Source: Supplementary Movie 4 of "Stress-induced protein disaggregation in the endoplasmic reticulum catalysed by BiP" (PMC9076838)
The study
The authors express a metastable HaloTag-based probe protein (HT-aggr), which has no natural function in the cell, in the endoplasmic reticulum (ER) of mammalian cells, and ask how the ER handles a protein prone to misfold and aggregate, with and without ER stress.

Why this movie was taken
It is one of a set of four (Movies 2-5) used to measure probe turnover, with the K73T variant or wild-type HaloTag, each untreated or stressed. Here CHO-K1 cells stably expressing ER-targeted HT-aggr (K73T) were labelled for 6 h with the red HaloTag ligand TMR, washed, and followed in tunicamycin (0.5 µg/mL), an N-glycosylation inhibitor that causes ER stress. Red shows only probe labelled before the wash; probe made later is dark. Labelled probe is also shared between daughter cells at division, so the authors divide intensity by confluence. Single red-fluorescence panel, Incucyte 10× objective, one image every 4 h, printed clock 0 to 1 d 12 h. Scale bar 200 µm; field 0.88 × 0.65 mm.

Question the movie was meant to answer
How does the red signal from the labelled probe change over time in tunicamycin-treated cells, and at what rate?

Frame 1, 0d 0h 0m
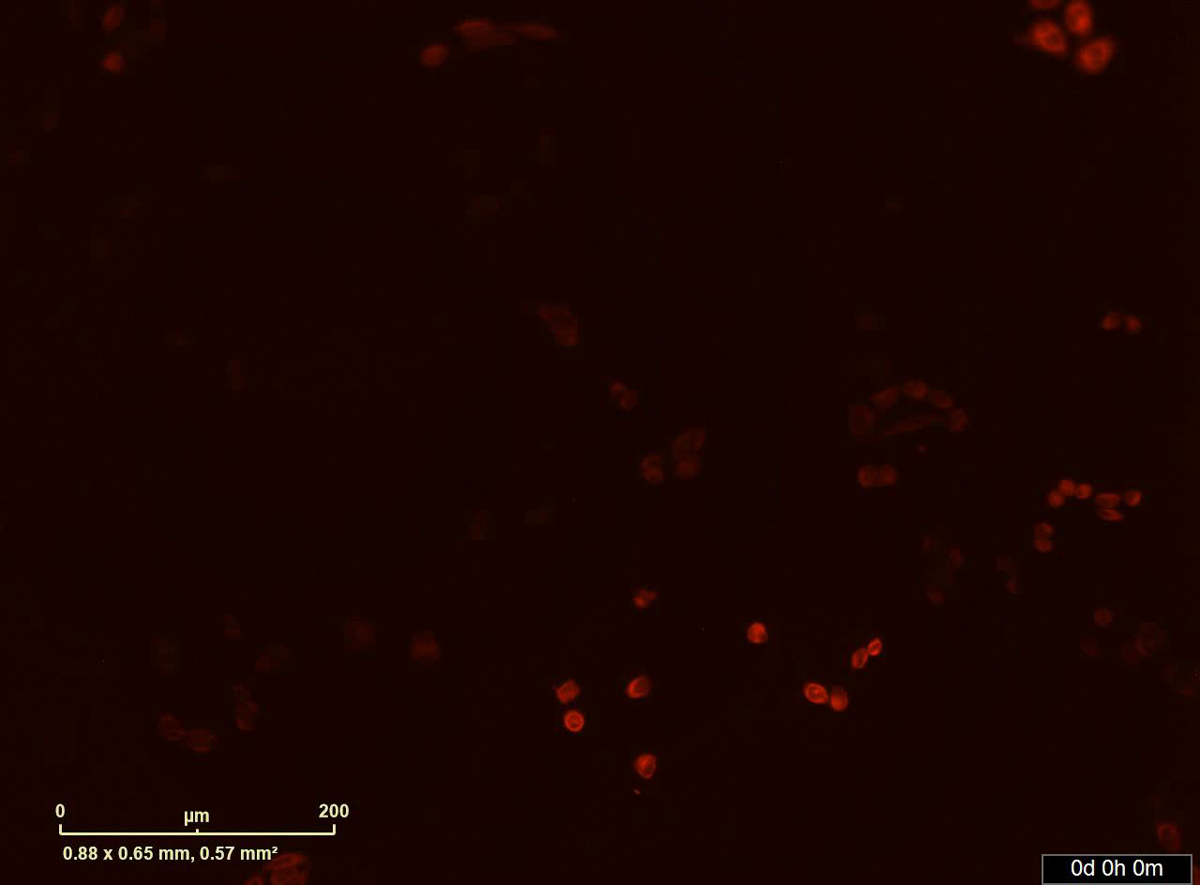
These CHO-K1 cells carry K73T HT-aggr in the ER, a metastable client with no job there, so its fate depends on the cell's own quality control. Normally, ER chaperones hold or refold such a protein, and failures can be retrotranslocated for proteasomal degradation (ERAD), sent to lysosomes, exported or left to aggregate. TMR binds HaloTag covalently, so the labelled cohort should only be lost or diluted between daughters while newly made probe stays dark. That holds only if the wash removed free dye: in other work, residual ligand can stay in cells through several washes (PMC7255903). Tunicamycin blocks N-glycosylation, so native glycoproteins misfold and, in other work, activate the unfolded protein response, which expands chaperone and ERAD capacity while slowing translation. The experiment asks how fast the old cohort disappears under that load.

At the start of the chase the cohort sits where ER should be: in the brightest cells TMR forms a ring or crescent around a dark centre, probably the nucleus, with no obvious large puncta, although 10× could not resolve small aggregates. Probe load differs greatly between cells, from bright to barely detectable, probably reflecting uneven expression in the stable line. Cells are sparse, many rounded and in pairs or short chains that may be recent sisters, leaving ample room to divide. Stress effects cannot yet be judged from one time point.

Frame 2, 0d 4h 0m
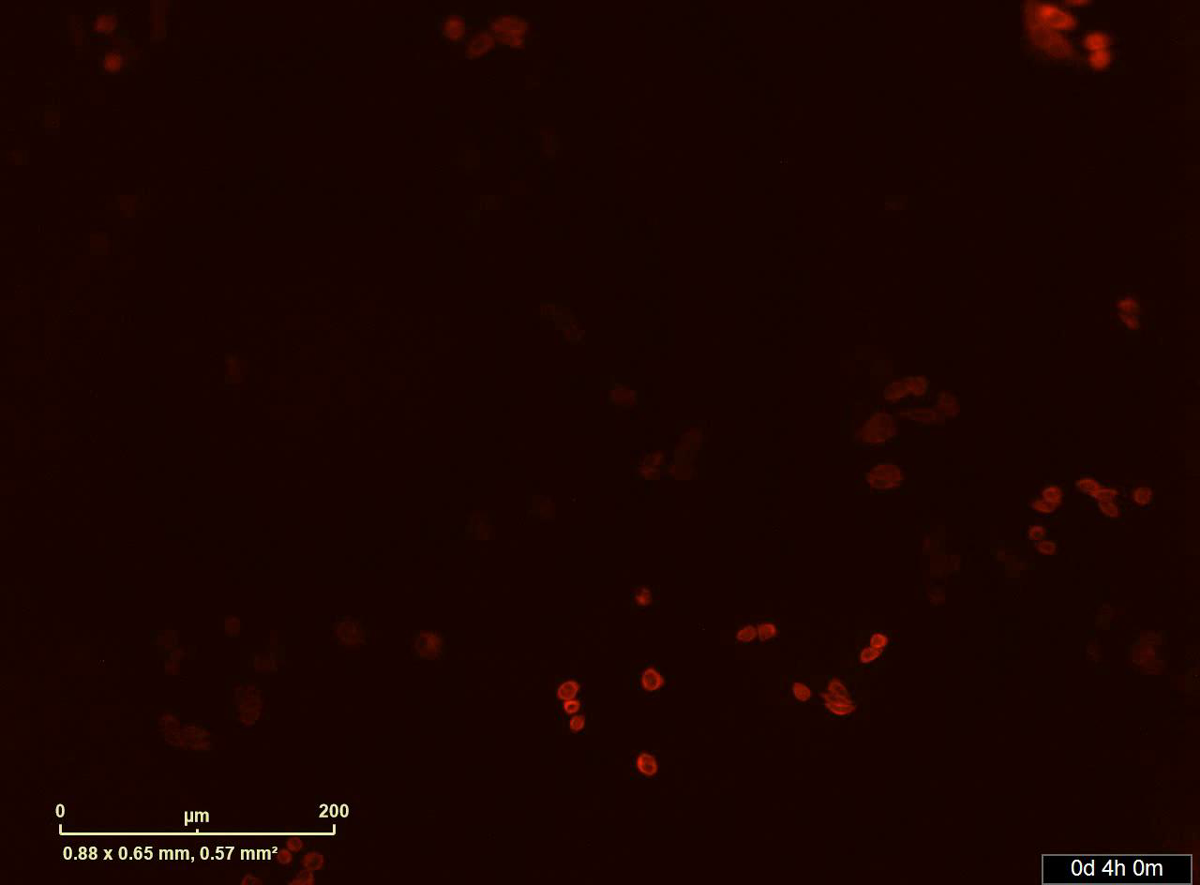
In the first four hours the cells keep dividing and keep their labelled probe in the ER, so tunicamycin has neither stopped the cell cycle nor triggered rapid clearance. A lone bright cell near the centre of the lower field is now a touching pair, and a neighbouring two-cell group has become three. At the upper right, one cell of the brightest group is now two rounded bodies in contact. All three are probably divisions, though a four-hour gap cannot exclude migration. The resulting cells are all clearly labelled, as expected if the ER and its TMR-bound cargo are shared between sisters. Summed over each lower-field lineage the label has not fallen, so the lower brightness per sister is dilution rather than proteolysis.

Several weakly labelled cells, including a spread group in mid-field, have dropped to about half their signal or less without obvious division. A loss that steep in four hours, while bright lineages lose nothing, fits spreading or focus, with signal falling close to background, better than ERAD or lysosomal turnover. The bright cells still show perinuclear rings, now crisper, without obvious large puncta. This argues against gross aggregation, but sharper focus could also crispen the rings.

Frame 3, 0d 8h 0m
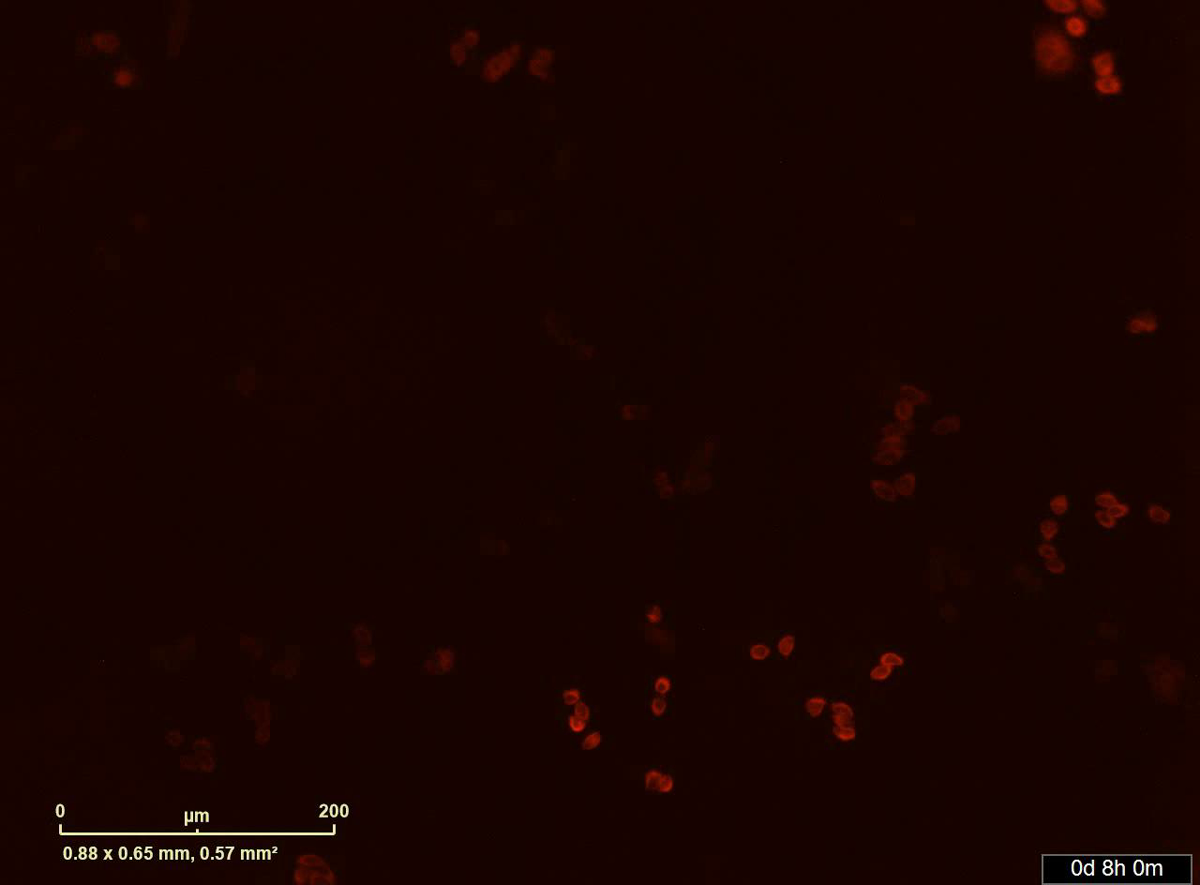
Division is now the clearest process diluting the old probe, and eight hours of tunicamycin has not stopped it. Two solitary bright cells in the lower field have each become a touching pair, and the nearby chain of three has become four. A dimmer oval below the mid-right cluster now shows two separate cells, but it already had two lobes at the start, so this may be a pair moving apart rather than a new division. The new sisters are smaller and both labelled, the split looking roughly even, as expected if each inherits part of the mother's ER with its cargo.

Bright pairs that kept their cell number make a useful comparison. The two cells left of the lower-right cluster have moved apart, yet they and the neighbouring pair still show clear perinuclear rings. Their summed label is about a tenth lower than four hours ago, but dividing lineages fell by the same amount and all are back near their starting value, so a shared change in focus is likelier than turnover. Proteolysis or export of the labelled cohort is therefore probably slow on this timescale, at least in these cells. Any boost to ERAD from the unfolded protein response has not produced abrupt clearance. No large puncta have appeared.

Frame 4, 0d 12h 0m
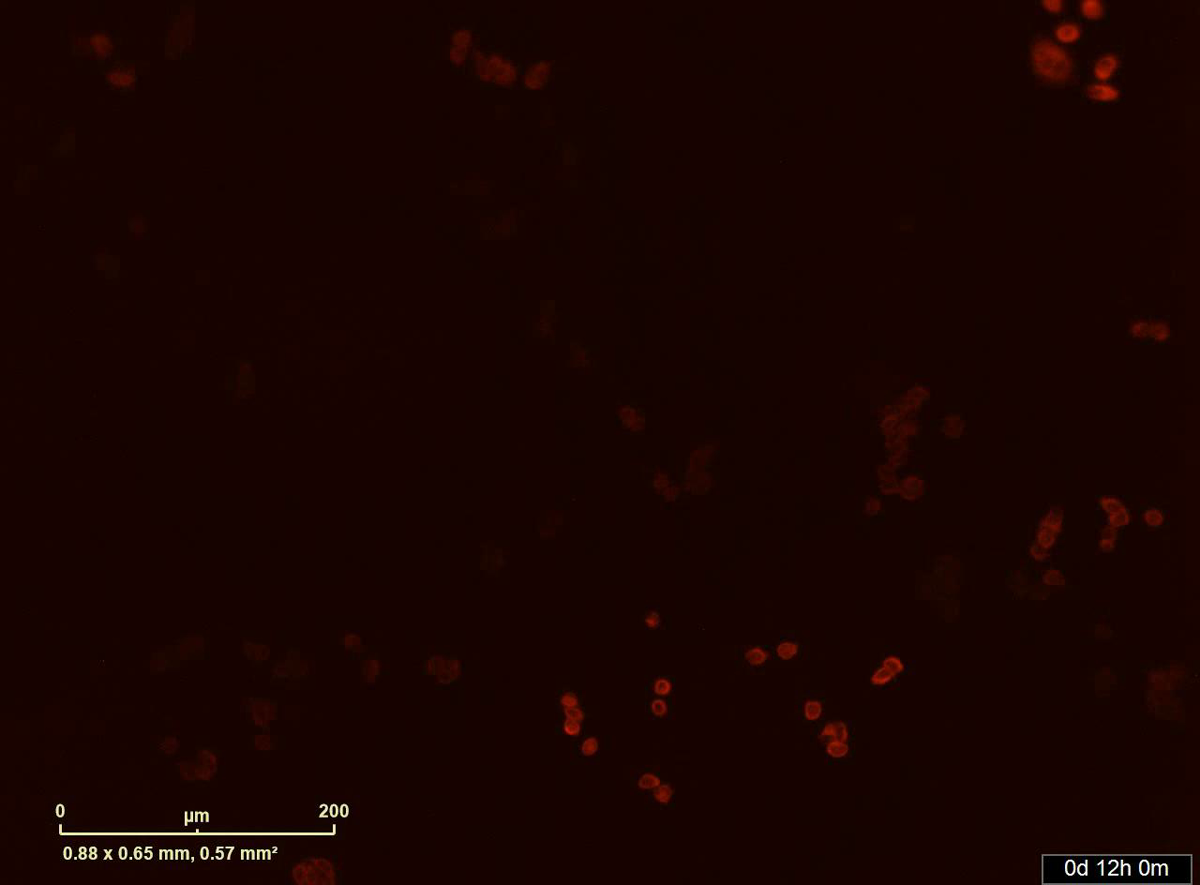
Division has paused among the brightest lower-field cells, which gives a test of turnover without new sisters, and they lose very little probe. The chain of four and the bright pairs keep their cell number, and the sisters at the bottom have merely moved apart. Their rings are dimmer at the peak, but the labelled outlines have grown, and the label summed over these lineages is only about 3% lower than four hours ago. Most of the dimming is therefore the same ER cargo spread over a larger cell outline, and removal by ERAD, lysosomes or export is too slow to separate from focus.

Cells that divided within eight hours would not be due again yet. Tunicamycin may also be starting to hold some cells in G1, as ER stress does in other work through loss of cyclin D1 (PMC3335095). Division has not stopped everywhere: a dim cell in the lower left is probably now two.

The mid-right cluster looks fainter because its cells overlap and spread; its summed label is down only about 5%. No large puncta have formed, and no cell has abruptly emptied.

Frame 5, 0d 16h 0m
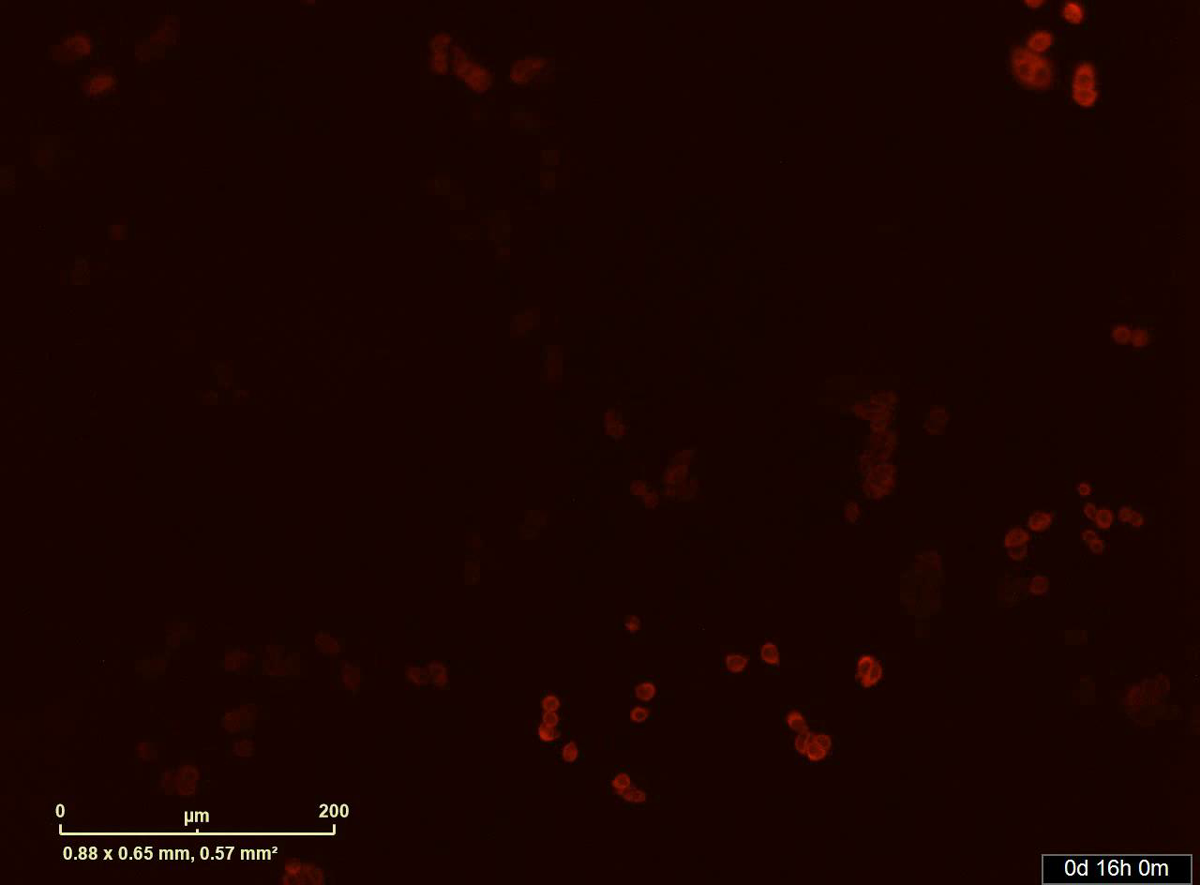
Division has resumed or continued in part of the population, so sixteen hours of tunicamycin has not imposed a general cell-cycle block. In the bright group at the right, a solitary cell and the cell below the neighbouring pair have each probably become a small doublet, and that pair now appears as three cells. All the products carry labelled probe, as expected from sharing the ER between sisters. Their small size could also reflect shrinkage or fragmentation of dying cells, but similar small sisters appeared after earlier divisions. This weakens my earlier suggestion of G1 arrest as a general effect.

The lower bright chain and pairs still keep their cell number and show little further dimming. Their perinuclear rings persist, so loss of ER-retained probe by ERAD, lysosomes or export remains slow in these cells. The large bright cell at the upper right now looks lobed, which could mean division, several nuclei or clearer focus. No large puncta are evident.

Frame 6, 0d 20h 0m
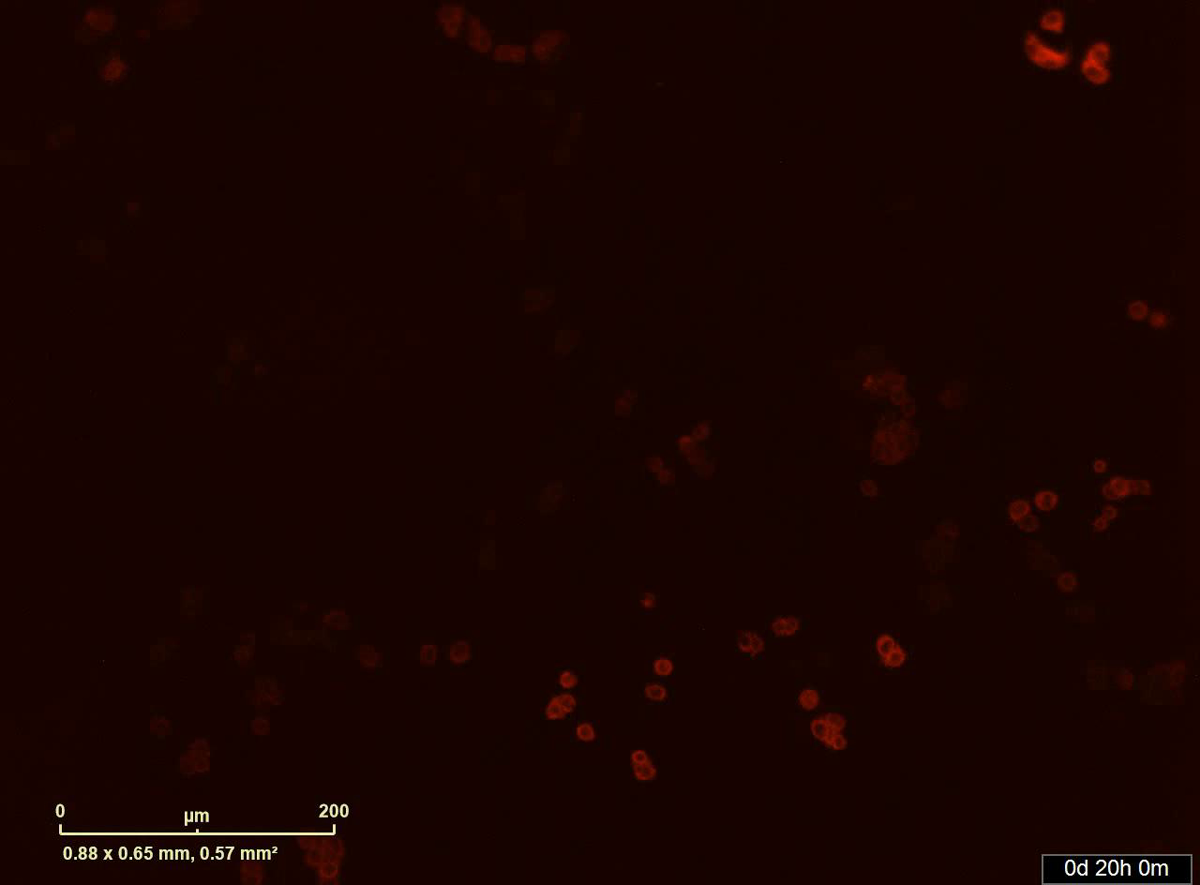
Division has now reached cells that had served as a non-dividing comparison. The two bright cells that moved apart by eight hours have each probably become a touching doublet of dimmer, ring-shaped sisters, so tunicamycin has delayed these cells at most, not arrested them. From here their fading mixes sharing between sisters with true turnover, which is why intensity must be corrected for growth. The upper cell of the neighbouring cluster has rounded up and lost its dark centre, perhaps on entering mitosis, when the nuclear envelope breaks down, though focus could do the same.

The nearby four-cell chain and the bright doublet to the right keep their cell number, rings and most of their signal, so removal from the ER still looks slow. In the upper right, the large lobed cell now has its probe in a bright crescent around a dark region. A swollen nucleus or vacuole may have displaced the ER, but rotation or movement could explain it, and one cell cannot establish ER stress damage.

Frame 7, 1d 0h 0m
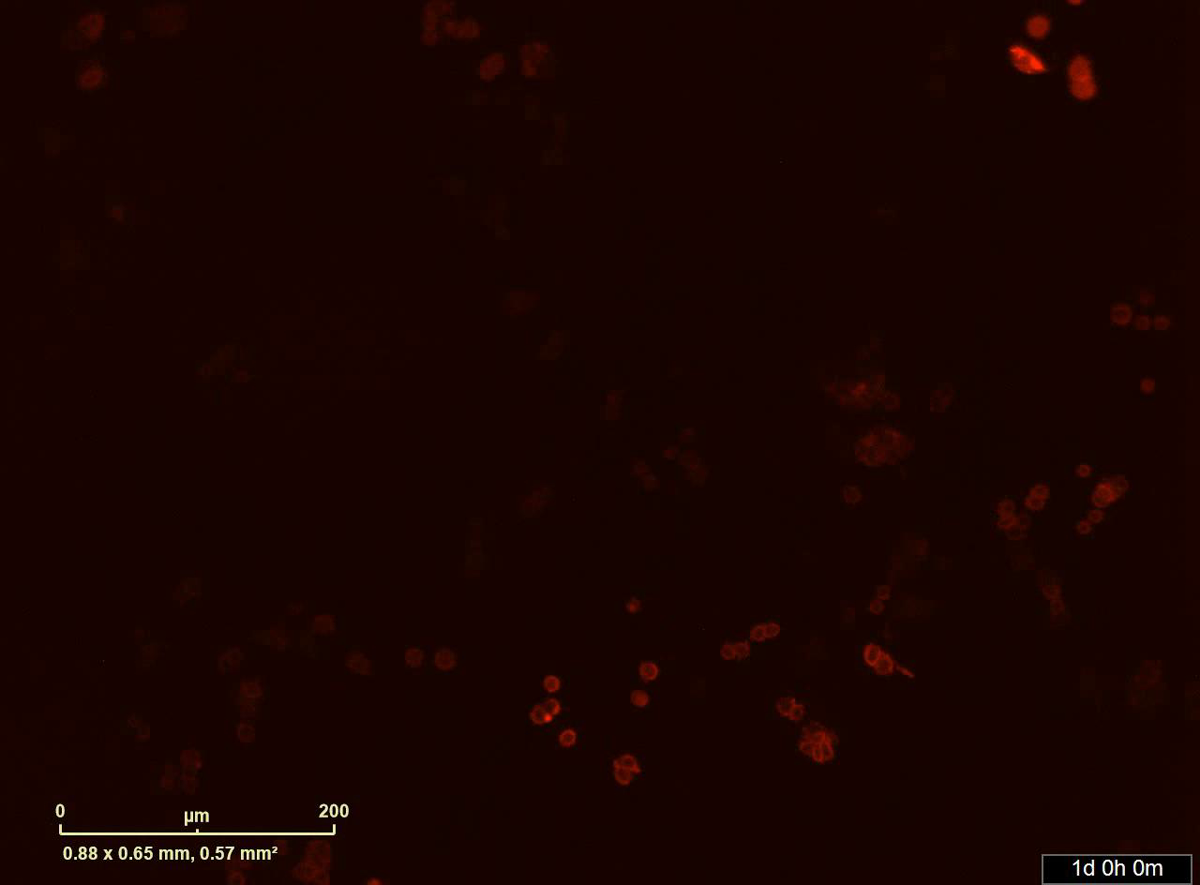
Division continues a full day into tunicamycin, carrying the old probe into more and dimmer cells. The rounded cell above the lower-right cluster is now two small, dimmer ringed sisters, which supports my guess that it was in mitosis. The cluster below it shows more cell outlines over a larger area, while its summed label with the pair is almost unchanged, again sharing rather than loss. The pair near the right edge is now a group of about four, probably through division, although arrivals are possible. The pace looks slow: in the untreated K73T movie one isolated cell has given at least seven by this time, whereas five lower-field founders here have given about twelve, though one field of each is a thin comparison.

The four-cell chain still holds its number, rings and nearly all of its starting signal. A compact bright spot now sits where two of its cells touch. These two cells plus the spot hold the same label as the two cells did four hours ago, so the spot is probably their own ER cargo gathered or overlapping, not an arrival, and one spot does not show aggregation. The bright doublet to the right has extended a thin labelled process, probably a cell protrusion containing ER. The upper-right crescent cell is now compact and spindle-shaped, so its dark region was not a lasting vacuole displacing the ER.

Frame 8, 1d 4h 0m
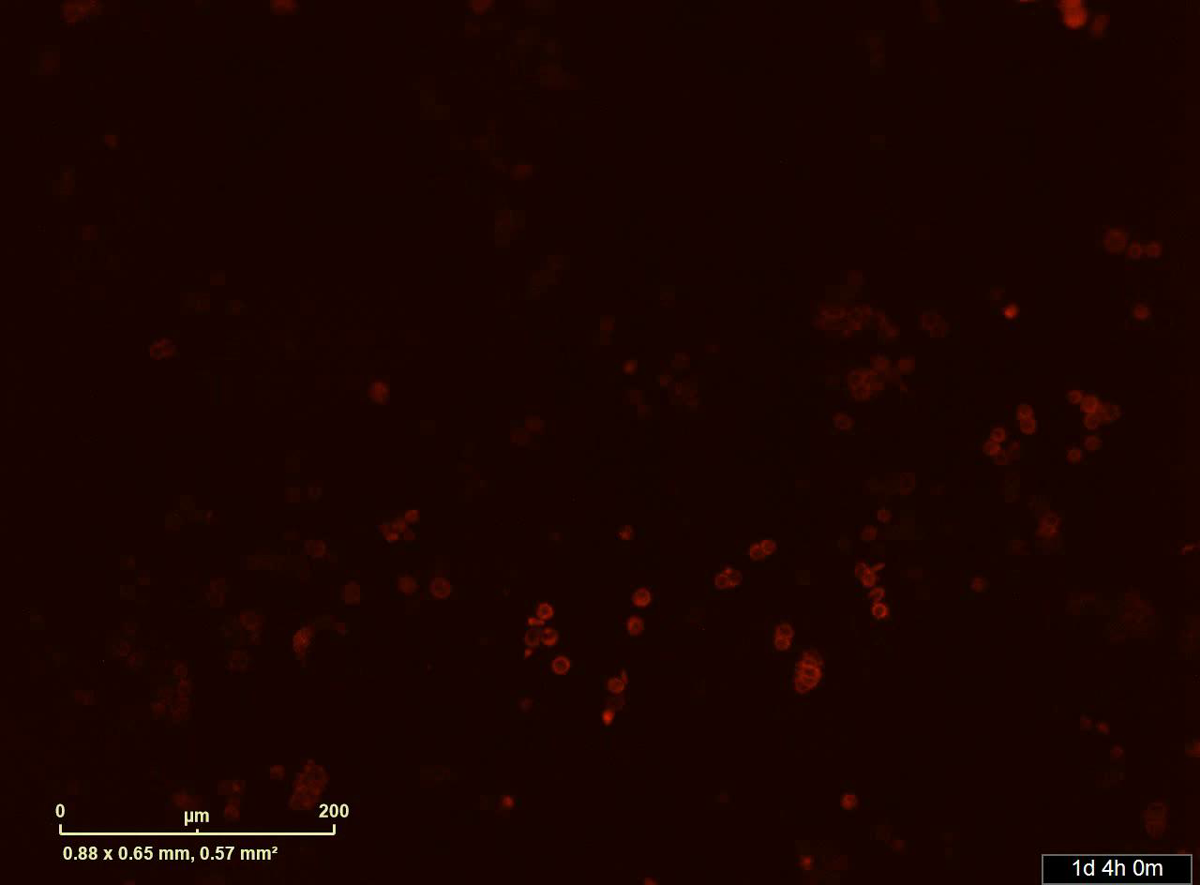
Loose labelled material now appears across the field, and some bright cells change shape sharply, but they keep their old probe. The field has jumped by about 50 µm, removing the brightest upper-right cells from view, so their loss is not turnover. The parallel wild-type probe culture in tunicamycin shows a similar jump and similar new bright bodies at the same hour, so handling of the plate probably stirred up loose cells. Compact labelled cells and a small group in formerly empty areas are best read as such arrivals.

In the four-cell chain, one cell has dimmed to a faint ring, the compact spot between cells is gone, and small bright bodies lie just outside. The faint ring and these bodies together hold about as much label as one whole cell, and the chain's total is unchanged within about 3%. They are therefore probably parts of the same cell, with ER gathered into lobes or blebs. In the lower doublet, a faint stretch ends in a compact bright body, and again the doublet's total is unchanged, which fits a cell drawn out and contracting rather than unequal sisters. Prolonged ER stress can cause blebbing during apoptosis, but disturbance could do the same.

Elsewhere division probably continues: the doublet with the process is now about four labelled outlines. Neighbouring single cells and pairs keep their rings and their summed signal, so clearance from the ER remains slow.

